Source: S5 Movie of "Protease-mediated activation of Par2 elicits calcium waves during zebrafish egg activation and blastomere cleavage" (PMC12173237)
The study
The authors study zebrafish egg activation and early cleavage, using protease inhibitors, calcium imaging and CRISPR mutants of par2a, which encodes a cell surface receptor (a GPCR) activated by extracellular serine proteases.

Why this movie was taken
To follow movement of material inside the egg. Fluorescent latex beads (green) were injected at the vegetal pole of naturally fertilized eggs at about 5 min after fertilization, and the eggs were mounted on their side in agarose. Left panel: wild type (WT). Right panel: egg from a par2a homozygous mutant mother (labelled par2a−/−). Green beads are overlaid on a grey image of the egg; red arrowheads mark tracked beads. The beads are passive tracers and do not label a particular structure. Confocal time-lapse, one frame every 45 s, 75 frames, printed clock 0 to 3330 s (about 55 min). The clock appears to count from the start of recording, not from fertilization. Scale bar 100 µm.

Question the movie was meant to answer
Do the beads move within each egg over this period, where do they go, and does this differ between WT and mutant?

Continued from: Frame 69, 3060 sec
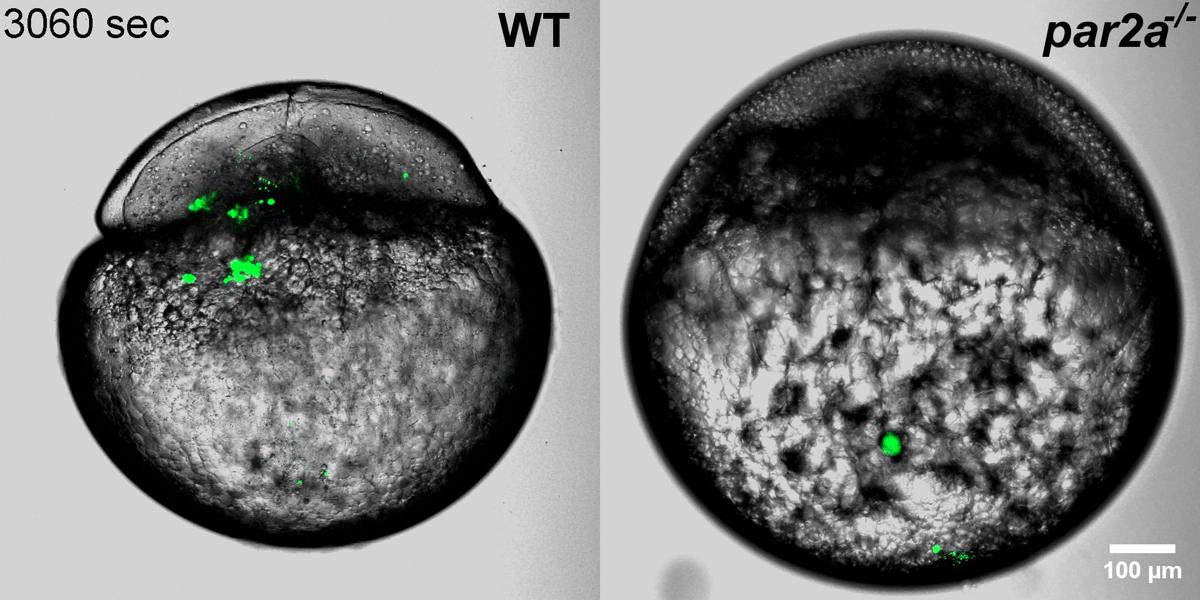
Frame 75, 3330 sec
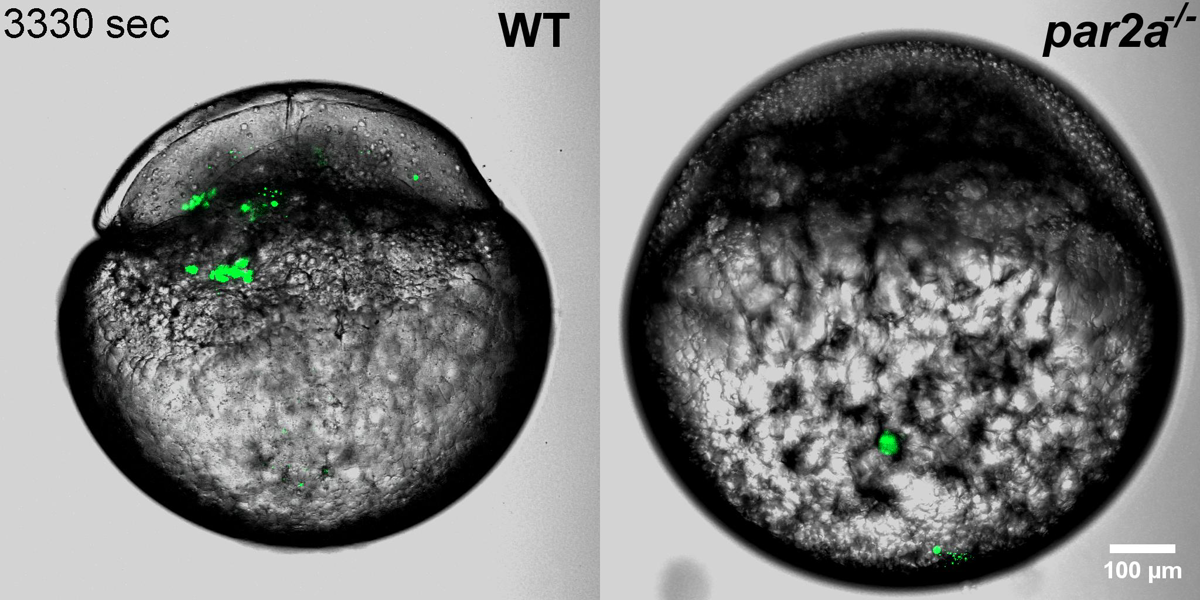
The wild-type egg makes no new animalward pulse before the recording ends, and motion is now mostly sideways. Its tracked clump sinks only about 5 µm but drifts about 15 µm laterally and stretches parallel to the blastodisc base, while the neighbouring lateral bead rises about 14 µm. Flow is probably turning along the yolk boundary, with the clump still on the yolk side. A bead in one blastomere moves outward another 16 µm. In the other, the outer piece of the companion clump barely moves and the inner piece comes back about 15 µm toward the midline, so the spreading is fading. The first seam darkens again, with a small notch at the animal pole, and the arched line lies closer to the surface. Blastomere rounding late in the second division could do this, but a second furrow remains unconfirmed.

The mutant's clump and vegetal specks remain within about 5 µm, and no furrow forms. The pale lobe beneath its cap loses its outline and short axial strands darken, so local rearrangement continues. Over 55 min, one wild-type egg streamed repeatedly and this mutant did not, fitting a maternal Par2a requirement; the mechanism is not shown.

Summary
The zebrafish egg separates cytoplasm from yolk by streaming: cytoplasm moves between the yolk globules to the animal pole, while yolk is displaced vegetally. The wild-type egg already had a blastodisc at 0 s and then streamed in pulses. During the first (0 to about 765 s), small beads rose at up to about 45 µm/min, and the vegetal clump climbed more slowly. Streaming stalled and partly reversed until about 1170 s. A second pulse ended near 1620 s, just before the first furrow notched the animal pole (1710 s) and cut in. A third, slower pulse ran from about 2385 to 2745 s. Later flow was mostly sideways, and a second furrow was never confirmed. Cytoplasm drained from the yolk, leaving a sharp base beneath two blastomeres. Cell-cycle-controlled actin flow probably drives this, as other zebrafish work suggests (PMC10284390), but neither actin nor the cycle was imaged.

The mutant egg kept a coarse, mottled yolk and a dark cap, rearranged only locally, and formed no furrow.

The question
Yes, the wild-type beads move; the mutant's barely do. The tracked wild-type clump rises about 250 µm net but stops beneath the blastodisc (0, 765, 1485, 2610 and 3330 s). Its companion clump and some smaller beads reach the blastomeres, while a few stay deep, one of them sinking about 50 µm. The mutant clump drifts only about 20 µm in 55 min, and its vegetal specks remain near the cortex.

The movie answers clearly for these two eggs, but only partly for the genotype: it shows one egg each and one focal plane. In the paper's S4 movie, fertilized mild par2a eggs do form a blastodisc and cleave whereas severe ones do not, so this egg resembles a severe one, though its class is not labelled. The same movie's unfertilized wild-type egg forms a blastodisc without cleaving, so a lack of fertilization alone would not explain the missing segregation. This movie cannot show how Par2a acts, or exclude streaming before recording or a much longer delay.

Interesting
1. Wild-type streaming is pulsed, with the second pulse stopping just before cytokinesis. The cell cycle may gate the driving force. Moderate confidence: pulses are visible, but only one cleavage is clear. Test by imaging actin and a Cdk1 reporter with beads, then blocking the cycle.

2. Two clumps that started side by side end in different places: the tracked one stalls in the yolk, while its similar-sized companion crosses into a blastomere during the third pulse. Local path and timing probably matter more than size. Moderate confidence, because the companion was out of focus from about 495 to 1665 s and the image is one plane. Test with dispersed beads of defined sizes, imaged in three dimensions.

3. The mutant yolk rearranges beneath its cap, forming a pale lobe and short axial strands, while vegetal beads stay put. Some contractility may persist without organized long-range flow, or the yolk may be settling passively. The local change is clear; its cause is uncertain. Test by placing beads near the cap, imaging actin, inhibiting actomyosin, and raising calcium to see whether streaming and cleavage recover.

